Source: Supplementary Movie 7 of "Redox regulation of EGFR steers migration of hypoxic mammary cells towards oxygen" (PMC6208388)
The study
The authors spot human MCF10A mammary epithelial cells as a small cluster in a culture well and lay a glass coverslip over it. The cells' own respiration uses up oxygen in the thin layer of medium, so oxygen is low in the cluster and higher outside. They film how cells move and test which pathways matter.

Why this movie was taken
It tests the role of the EGF receptor (EGFR). Left panel, "EGFR wt": MCF10A cells with wild-type EGFR. Right panel, "IS1": clone IS#1, which carries a constitutively active, EGF-independent EGFR mutant (D770_N771insNPG) and has its endogenous EGFR knocked out. According to the text and matching figure, both are confined, in complete medium with EGF. The view appears to be transmitted light (bright field), with no fluorescent marker visible. Each panel starts with the cluster edge at left and open surface at right. The printed clock runs from day 0, 0:00 to day 2, 0:00 (48 h); the methods give one image every 30 min. The scale bar length is not stated for the movie.

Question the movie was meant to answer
Does replacing normal EGFR with an always-active form change how confined cells move, in direction, speed or spread?

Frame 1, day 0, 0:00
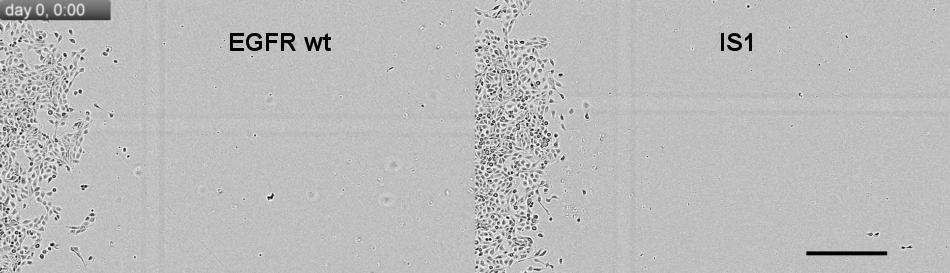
These are human mammary epithelial cells sealed under glass, where they consume oxygen faster than it can diffuse in from the side, so the cluster should turn hypoxic while the cell-free surface beyond it stays better oxygenated. Oxygen itself is not visible here, and how far the gradient has formed at clock zero is unknown.

In MCF10A cells generally, EGF binding activates EGFR, which signals through ERK and PI3K to drive protrusion, motility and division. The IS1 cells carry only an exon 20 insertion mutant whose kinase is active without ligand. The comparison therefore asks whether confined cells need EGFR activity that can be regulated by ligand or by their surroundings, or whether constant activity changes their direction, speed or spread.

Both populations are still compact, with ragged margins facing almost empty substrate. Spindle-shaped or tapered cells at the edges suggest that they are attached and polarised, and a few lie just ahead of the margin, but one frame cannot show whether they are migrating. The IS1 cluster looks more densely packed, with many rounded, refractile cells that could be dividing, loosely attached or dying. Denser cells might also deplete oxygen faster, so the two starting points are not perfectly matched.

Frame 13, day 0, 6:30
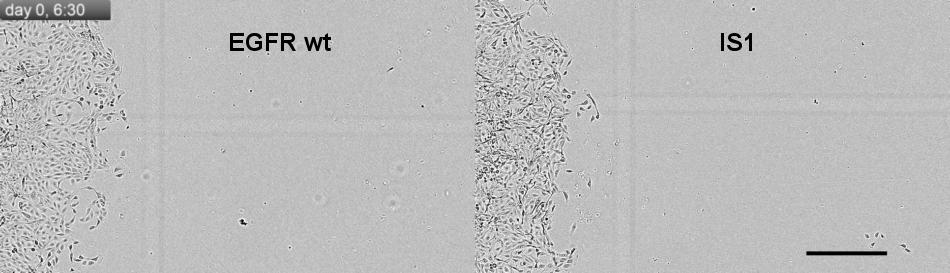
The wild-type cells have begun moving outward as a connected sheet, while the IS1 cells have changed shape but hardly advanced. For the first two to three hours the wild-type cells mostly flatten, elongate and close the gaps inside the cluster; then the margin moves steadily outward, catching up with some cells ahead of it. Many cells behind the front have also thinned and spread, so this looks like collective migration rather than a few leaders escaping.

The IS1 cells also turn from rounded to spindle-shaped within about 1.5 hours, so most of the rounded cells noted earlier were probably incompletely spread rather than dying. They stay crowded and point in mixed directions, and only a small group moves ahead of the margin. The mutant cells can therefore polarise, but probably lack a shared outward bias. An oxygen gradient steering wild-type cells would fit, but crowding and free space could also drive them outward, and clonal differences or a short delay could explain the IS1 lag.

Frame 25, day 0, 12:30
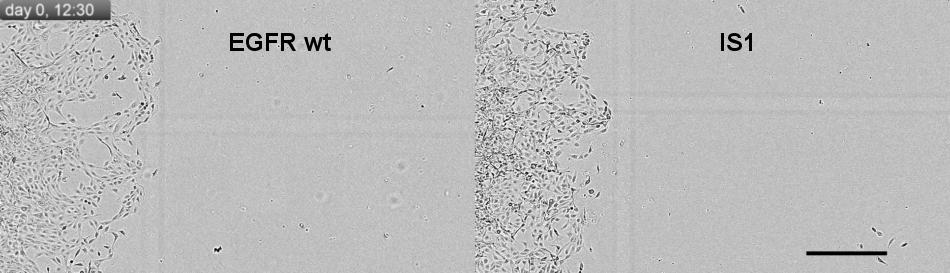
The wild-type front keeps advancing along its whole length and is now outrunning the cells behind it. Leading cells form a thin, linked band, while the zone between them and the crowded interior thins and opens into large cell-free holes from about 7:30 onward. My earlier "connected sheet" therefore needs refining: the cells travel as a loose, linked network. Free space alone does not readily explain this, because cells could have turned back into the holes, yet the band persists outward. A self-made oxygen gradient, probably strongest near the edge, would fit, as would contact guidance or faster motility where oxygen is higher.

IS1 cells now move outward too, and not only in one place. Cells from the margin join the small forward group by about 8:30, and together they form a tongue with a gap opening beside its tip. Most of the margin, however, gains about a quarter of a scale-bar length, as much as the tongue itself and against about 0.4 for the wild-type front, and a second, shorter lobe forms next to it. The interior stays crowded and no continuous leading band separates from it. Constant EGFR activity thus permits outward advance along much of the edge, but more slowly and so far without a coordinated front. A simple delay remains possible.

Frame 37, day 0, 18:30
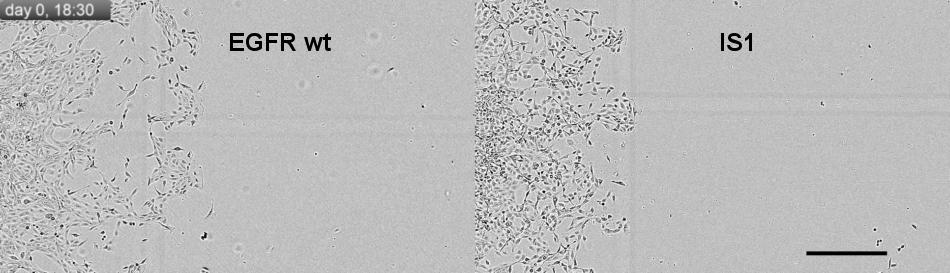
Both populations now move outward in compact leading groups that pull away from the cells behind, so the IS1 cells look less different than they did. The wild-type front advances about half a scale-bar length in six hours while its linked band frays and, from about 16:30, breaks into separate groups with scattered cells trailing. The crowded interior also spreads outward, yet the sparse zone between persists. Groups that keep going after losing their links are probably following an outward cue rather than being pushed from behind; oxygen would fit.

The IS1 tongue gains only about a third of a scale-bar length, but so does much of the margin, where further lobes grow on either side of it. The margin behind them thins into holes, and the first tongue's neck narrows. This second interval of advance along the edge favours a delay or a slower pace over an inability to move outward. Ligand-regulated EGFR therefore seems dispensable for outward bias, though mutant signalling, crowding or clonal differences could explain the slower, patchier advance.

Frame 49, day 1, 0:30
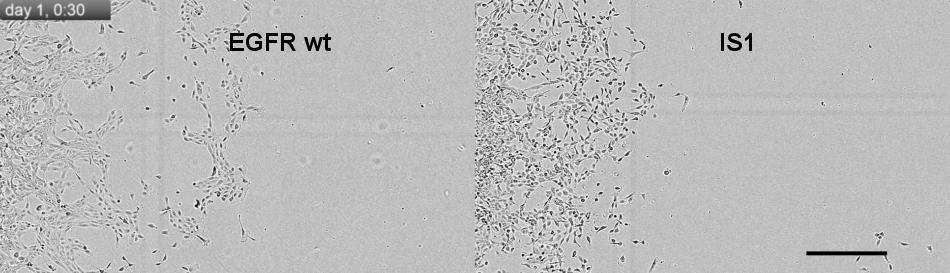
The wild-type front now travels as a detached, self-sustaining band, while the IS1 groups lose cohesion. Wild-type cells advance just over half a scale-bar length, much as in the previous interval. Their separated groups partly re-link into a narrow, uneven chain, and few cells remain in the zone behind it. The bulk follows but does not close the gap, so pushing from the interior cannot explain this movement. A moving oxygen gradient, shaped by the band's own respiration, could keep the cells together and heading outward.

IS1 tongues loosen from about 21:30 to 23:30 and merge into a broad, scattered margin, while cells refill many of the holes behind. The margin gains only about a quarter of a scale-bar length, with a few single cells ahead. My earlier reading of growing similarity and a simple delay is therefore weakened. IS1 cells remain motile, but constant EGFR signalling may make outward movement less persistent; weaker adhesion, proliferation or clonal differences could also explain the dispersal.

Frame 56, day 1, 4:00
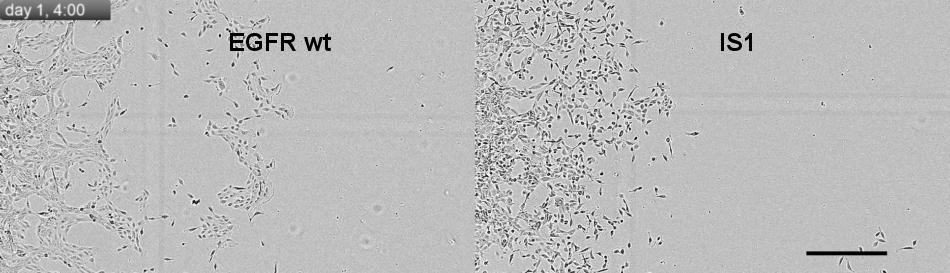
The wild-type band keeps travelling as a self-contained unit: its front and rear both shift outward by about a third of a scale-bar length, roughly the earlier pace. It is still uneven, with an upper group leading and a curved, compact group below, and a few cells dropping behind. The main population barely advances, gathering into cords around rounded gaps. Cells at the band's rear probably keep up because a shared cue, perhaps an oxygen gradient sustained by their own respiration, travels with them, though adhesion could also hold them together.

In IS1, a few margin cells gather into a small cluster by about 1:30, and cells behind join it to form a new tongue. It gains only about a fifth of a scale-bar length, while most of the margin hardly moves and single cells ahead show little net escape. The earlier loss of cohesion was therefore not permanent: constant EGFR activity still allows local collective advance, but not yet a sustained, detached front.

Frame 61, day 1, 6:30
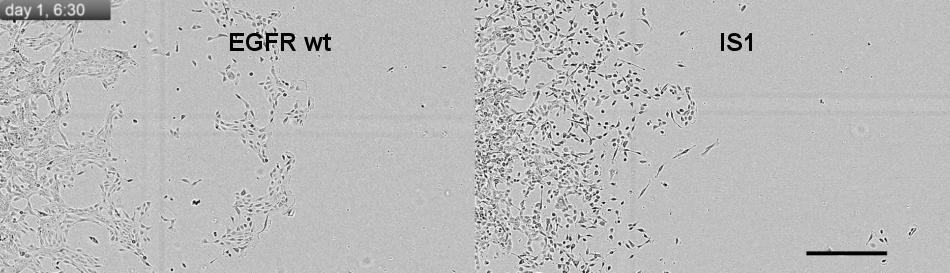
The IS1 cells now push out a tongue at about the wild-type pace, so constant EGFR activity does not cap the speed of local collective advance. Its tip gains roughly a quarter of a scale-bar length, and by 6:30 its leading cells form a curved rim with a thinned zone behind, much as the wild-type front did before it detached. This supports an outward cue acting on mutant cells, possibly oxygen depleted locally by the group. Just beside the tongue, several elongated cells string out separately, while most of the margin gains little. The remaining defect therefore looks more like poor recruitment or coordination along the edge than slow movement, though clonal differences could also explain it.

The wild-type band moves outward by about a quarter of a scale-bar length while its links change. Its two lower groups join, but by 6:30 they have parted from the central group, and the foremost upper cells round off into a small cluster of their own. The separated parts still keep nearly the same pace across open surface, which a shared cue explains more easily than adhesion alone. The main population advances only slightly, so the band still moves independently of it.

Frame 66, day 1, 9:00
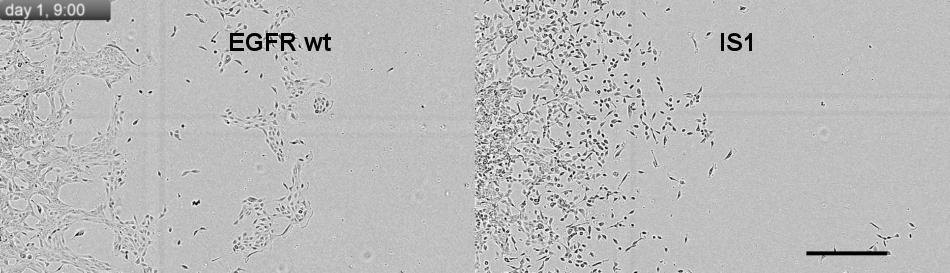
The IS1 tongue holds together only briefly and then loosens, so its mutant cells can organise outward movement but not sustain it. Until about 8:00 the rim stays a tight arc and moves outward. By 9:00 it has broken into small clusters and separate cells, and cells from behind have scattered into the thinned zone. Its tip still gains about a quarter of a scale-bar length, so cohesion fails before speed does. This weakens my comparison with the wild-type front before detachment. The single cells beside the tongue re-extend and turn, some gaining ground but without a shared heading. Constant EGFR signalling may weaken adhesion or coordination, or refilling may flatten any local oxygen gradient; clonal differences remain possible.

The wild-type band advances about as far, yet stays compact: one leading group gathers into a rounded cluster and the lower group remains cohesive. A central group lags slightly, so the band is stretching unevenly, while the main population still trails far behind.

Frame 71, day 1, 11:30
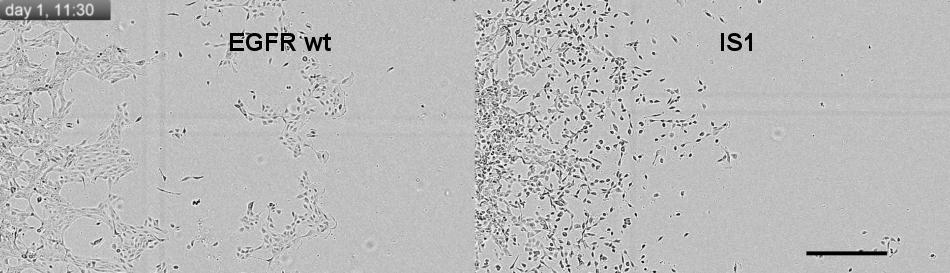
The wild-type population now advances on two levels: the detached band continues outward, and the main mass behind it pushes out rounded lobes. The mass gains about a fifth of a scale-bar length, much like the leading band, while a thin strand along its middle fills into a broad, cohesive lobe. This softens my view of the bulk as merely trailing. Oxygen depleted by the bulk itself could be driving this second advance, though crowding or proliferation could too.

The band itself is looser. Its rounded cluster opens into an uneven edge by about 10:00, and the lower group stretches because its front moves farther than its rear. Its compactness is therefore dynamic rather than fixed by strong adhesion.

The IS1 tongue gains a similar distance as scattered cells that line up into a loose arc around 10:30, then spread apart again. The wider margin gains little, although its cells keep changing shape and rearranging. Constant EGFR activity thus supports motility, and shared outward movement keeps re-forming without lasting; clonal differences remain possible.

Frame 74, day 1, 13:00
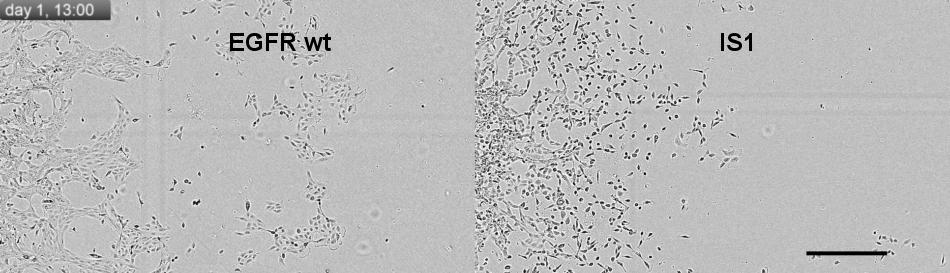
The IS1 cells are probably turning fast motility into little net progress. Within the tongue and the margin behind it, neighbours regroup so much every half hour that few cells can be matched. A radial string in the tongue becomes a loose cluster by 12:00, then scatters and partly lines up again, and similar short chains form and dissolve at the margin. Yet the cluster at the tip barely advances and the margin gains only slightly. This suggests that constant EGFR activity leaves motility intact while direction and cell contacts are short-lived, although clonal differences remain possible.

The wild-type band moves outward by roughly a seventh of a scale-bar length, and its cells keep their neighbours longer. It is still fraying: the central group separates from the leading upper group, and a few cells drop behind the lower group as its front advances. The main mass's lobes hold together but gain less than the band, so their advance has slowed since the last note. An outward cue still fits, but it does not keep every cell in the band.

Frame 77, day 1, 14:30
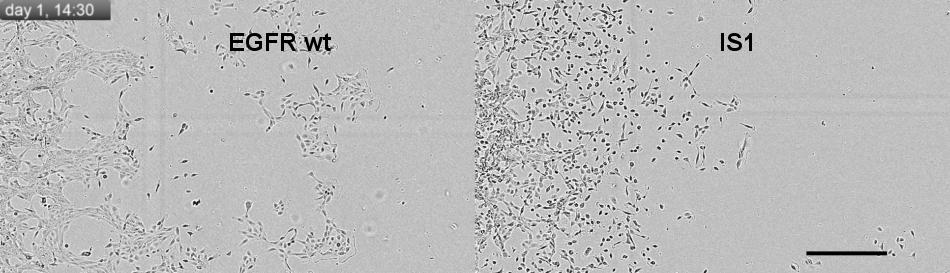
The IS1 tongue shows that mutant cells can stay together and advance, but only in a few places. At its tip a small cluster keeps its identity for the whole 1.5 hours. It stretches into a stack lying across the direction of travel and moves outward by about a seventh of a scale-bar length, matching the wild-type front. So "barely advances" in my last note described a pause, not a stall. Just behind, contacts remain brief: a string of cells present at 13:30 is gone by 14:00, although a loose knot seen then lasts to 14:30. The wider margin hardly gains, so motility with poor recruitment still fits constant EGFR signalling, or clonal differences.

In the wild-type band, the upper and lower groups lead while the central cells lag, gathering into a cluster and partly re-linking to the upper group. This softens my report that they were separating. In the main mass, the lowest lobe sends loose cells forward while the strand along its middle thins, so its advance is now uneven.

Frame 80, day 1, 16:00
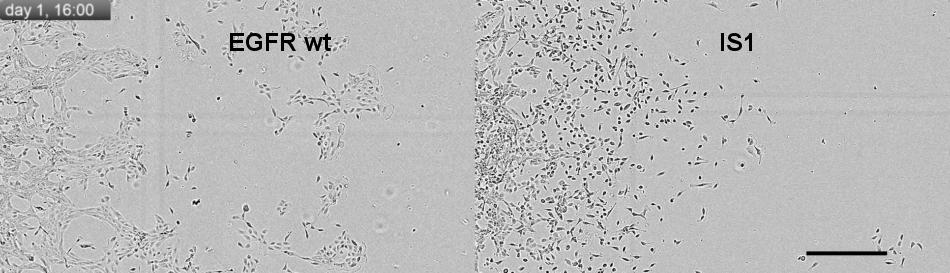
Wild-type groups keep heading outward when they sit within the band but barely move when left behind it. The leading upper and lower groups gain about a seventh of a scale-bar length behind broad, curved edges that are probably shared lamellipodia. A small separate cluster between them keeps pace, whereas a similar cluster behind the band hardly shifts. Position therefore seems to matter, as expected if the band carries its own oxygen gradient, although the stranded cells could simply be less motile. The lower group also rounds up. In the main mass, the strand bridging its upper lobes breaks into separate cells, with little outward gain.

The IS1 stack shortens into a loose cluster and advances a similar distance. By 16:00, elongated cells from the small group beside it have separated, carrying the tip farther. More cells now fill the tongue's base, so recruitment is not absent, but the interior still rearranges heavily. A sparse mutant patch far ahead shows no clear net drift, so motility alone does not give direction.

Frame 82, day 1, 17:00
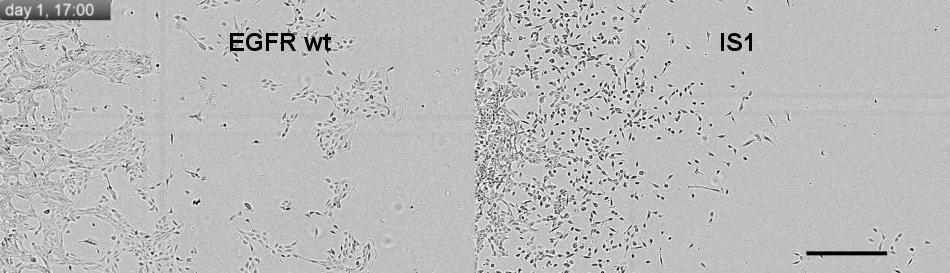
The IS1 cells move differently depending on how near they are to the crowded interior. Over this hour, a compact lobe at the interior's edge keeps its shape and place, while the looser cells just outside it rearrange between every pair of frames. This corrects my broad idea that constant EGFR activity weakens contacts: mutant cells can stay together, perhaps where low oxygen or crowding slows them. At the tongue's tip, elongated cells gain about a quarter of a scale-bar length, mostly in the first half hour, while the cluster behind opens into a loose string. Nearby, one mutant cell, or possibly two joined end to end, stays stretched along the outward axis. The wider margin hardly gains, so these escapes recruit few followers.

The leading wild-type groups gain only about an eighth of a scale-bar length, yet remain cohesive behind broad edges. Stragglers gather into small clusters that barely advance, again fitting a cue that travels with the band.

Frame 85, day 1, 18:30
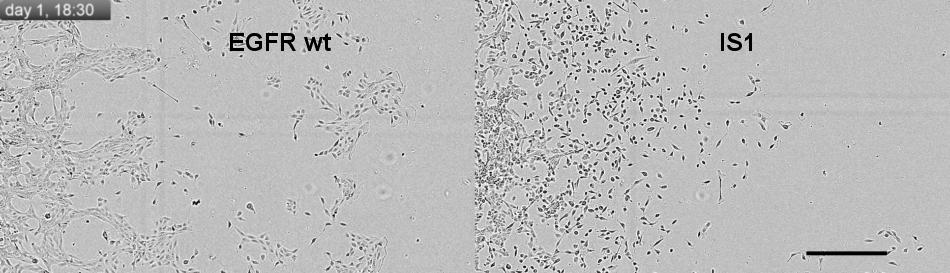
The IS1 cells can form a shared leading edge but lose it within half an hour. At 17:30 the cells at the tongue's tip line up behind a thin curved rim, probably joint lamellipodia, yet by 18:00 they have separated. These cells gain only about an eighth of a scale-bar length, close to the wild-type pace, though a single cell leads farther out. The stretched cell or pair I described as staying along the outward axis did not: a short, bent form appears there, then separate cells, then by 18:30 a long one across it, probably the same cells reoriented. Constant EGFR activity therefore seems compatible with protrusion but not stable shared polarity; clonal differences could also explain this.

Wild-type leading groups gain about a seventh of a scale-bar length, and the cluster below the upper group lengthens into a chain linked to it. The lower group's trailing string loses its thin link by 17:30 and stops gaining ground, while rear clusters barely shift. This fits either a cue confined to the band or adhesion to moving neighbours.

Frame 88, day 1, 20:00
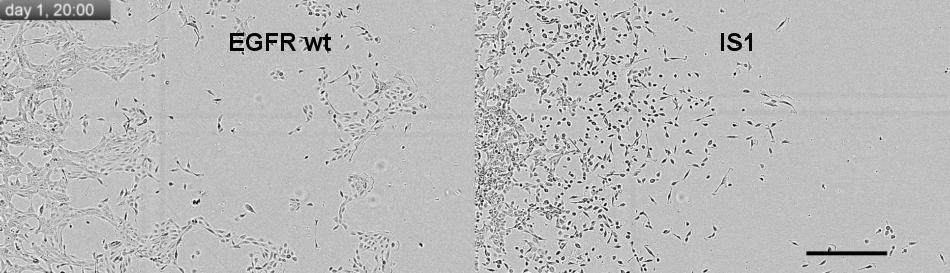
The wild-type main mass is now catching up with cells the band left behind. Its lowest lobe sends a file of cells outward by 19:30, and by 20:00 they form a nearly continuous chain with the stalled string, whose front has still gained nothing. This softens my view that the bulk cannot close the gap, at least along this path. Stragglers may serve as attachment points for followers, or the two may simply have met. The band's upper group advances by up to a quarter of a scale-bar length, but its rear thins into an arc around an opening gap; the lower group gains only about a tenth.

In IS1, elongated cells at the tongue's tip stay roughly parallel to the outward axis from 19:00 to 20:00, yet advance only about a tenth of a scale-bar length, mostly before 19:00. Alignment alone therefore does not ensure progress. The cell or pair beside them turns again, while loose cells behind keep rearranging with little margin gain. Constant EGFR activity still looks compatible with motility but poor persistence, although clonal differences remain possible.

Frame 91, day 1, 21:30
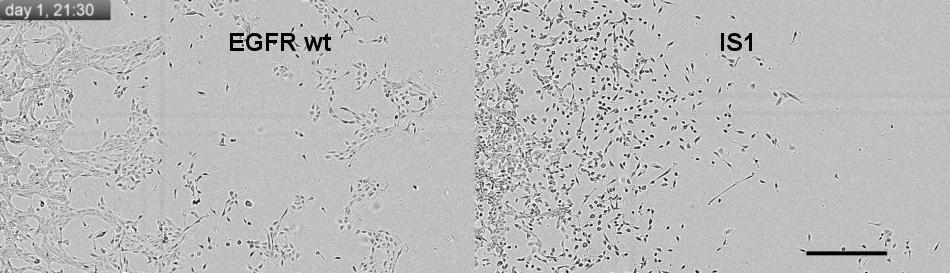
The wild-type main mass fails to hold its new link to the cells ahead. The chain from its lowest lobe has parted by 20:30, and the isolated cells cluster, then loosen, without net outward gain. My last note therefore overstated the catching up: contact did not restore their movement, which argues against lost adhesion alone stranding them. Further back, loose cells join the middle lobe as a lasting arm. The leading groups gain only about a seventh of a scale-bar length, and the upper one opens into a curved, linked rim around a gap, so front cells still outrun those behind.

In IS1, one cell, or two joined end to end, stretches to roughly two-thirds of a scale-bar length by 21:30. Its front probably advances faster than its rear detaches, so protrusion brings little displacement. The tongue's tip barely gains, and a flat, pointed extension of the crowded interior that was already there at 20:00 shortens and withdraws. Constant EGFR activity still appears compatible with protrusion but poor persistence; clonal differences remain possible.

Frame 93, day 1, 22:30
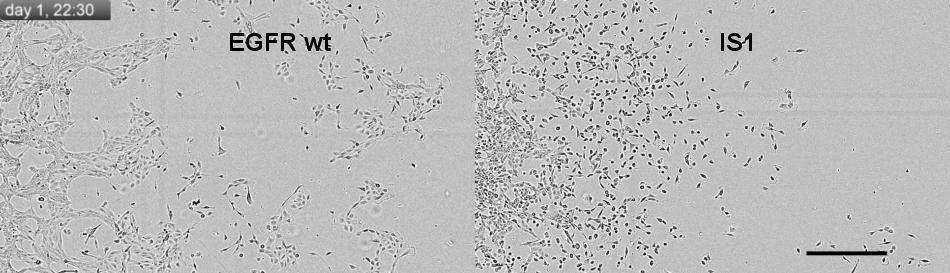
The IS1 cell or pair stretched beyond the margin loses its long form without gaining ground. At 22:00 it still spans about 0.6 of a scale-bar length, but its outer end has pulled back and its inner end reaches slightly inward; by 22:30 only short cells remain there. This corrects my view that its front was outrunning its rear: the cell was probably reversing, then shortening or separating. At the tongue's tip, elongated cells contract into a compact cluster, also without advancing. Near the interior, mutant cells line a gap at 22:00 but keep rearranging around it. Constant EGFR activity still fits protrusion with poor persistence, though clonal differences remain possible.

The wild-type leading groups gain roughly a tenth of a scale-bar length, with the upper rim still curved and linked. Stragglers behind regroup, including into a short arc, yet make little outward progress. In the main mass, the upper lobe edges outward while the lowest lobe's pointed end loosens, so its advance stays uneven.

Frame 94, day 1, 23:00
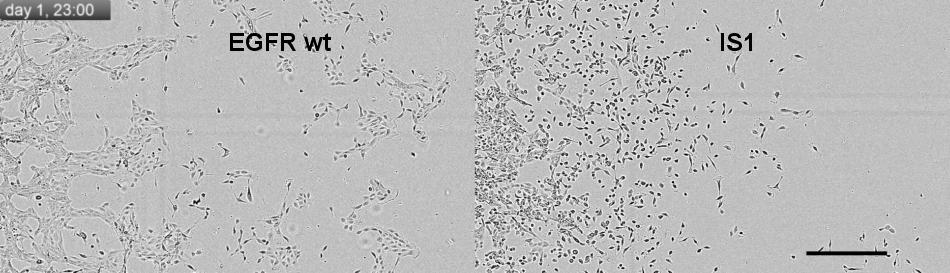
The IS1 cells seem to differ in how long they keep their neighbours, depending on how well they have spread. Just outside the crowded interior, a diagonal cord of flatter, joined cells holds its place and gathers more cells at its outer end, while small, rounder cells around it rearrange so much that few can be matched. My earlier statement that looser mutant cells rearrange between every pair of frames was therefore too broad. The flatter cells are probably more firmly attached and slower, so constant EGFR activity does not prevent stable contacts everywhere, though differences within the clone or in local crowding could explain this.

The scattered mutant field meanwhile thickens outward: cells lying more than about one scale-bar length beyond the original edge become nearly a fifth more numerous in half an hour. Outward movement, division or entry from outside the filmed area could supply them. At the tongue's tip, the compact cluster opens again, probably into the elongated cells now lying along the outward axis, with less than a tenth of a scale-bar length gained.

The wild-type leading groups edge outward by a similarly small amount and stay linked. Stragglers change arrangement, and the main mass's lobes barely advance.

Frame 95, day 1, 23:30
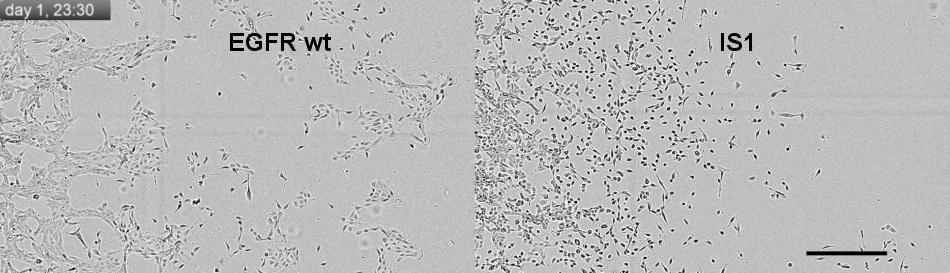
The scattered IS1 field keeps pushing outward, while the cord near the crowded interior grows by lining up cells along its own axis. Mutant cells more than a scale-bar length beyond the original edge increase by roughly a tenth again, with single cells now ahead of the tongue's tip, so the wider margin is gaining even though no group leads it. Proliferation could contribute.

The cord's flatter inner part stays put for another half hour, while spindle-shaped cells extend from its outer end in a broken diagonal file. They were probably recruited from the small, loose cells nearby, perhaps guided by contact with the cord, but too few can be matched to prove it. The cord supports my last note's link between spreading and lasting neighbours, and shows that mutant cells can align locally. That alignment runs obliquely, however. At the tongue's tip, the elongated cells spread apart again with almost no net advance, so short-lived shared direction still fits constant EGFR signalling, or clonal differences.

The wild-type leading groups edge outward by less than a tenth of a scale-bar length and keep their linked rims. Stragglers regroup without clear outward gain, and the main mass's lobes barely change.

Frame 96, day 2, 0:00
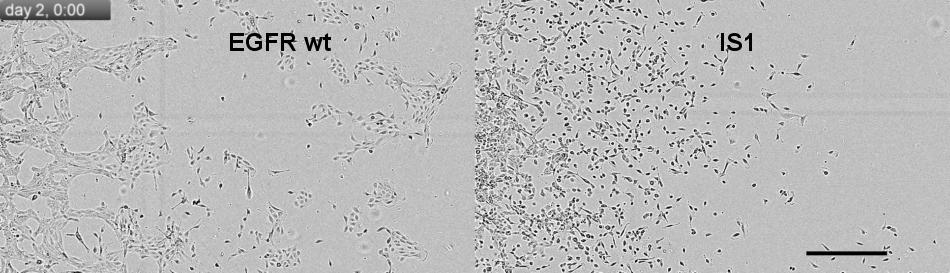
The IS1 cord thickens rather than lengthens over this last half hour. Its flat inner cells hold their place, while the broken file beyond them gives way to a patch of spindle-shaped cells lying side by side, mostly along the cord's axis. "Grows" in my last note was therefore too strong for the cord: mutant cells can align with neighbours, probably by contact, without turning this into advance. The elongated group nearer the margin disperses, and two or three thin, tailed cells there point in different directions. At the tongue's tip, cells re-form a loose chain with almost no gain, and the scattered field holds the ground it has just won.

The wild-type upper group draws out into a pointed tip that gains about a tenth of a scale-bar length and links to the central group. The string joining the lower groups has broken, leaving compact clusters; stragglers and main mass remain behind.

Over 48 hours, constant EGFR activity was compatible with motility, protrusion and brief collective advance at near wild-type speed, but IS1 lacked a sustained, detached front. Regulated EGFR signalling may help cells hold a shared heading, perhaps up an oxygen gradient. Oxygen was not visible, however, and one clone cannot exclude differences in density or adhesion.

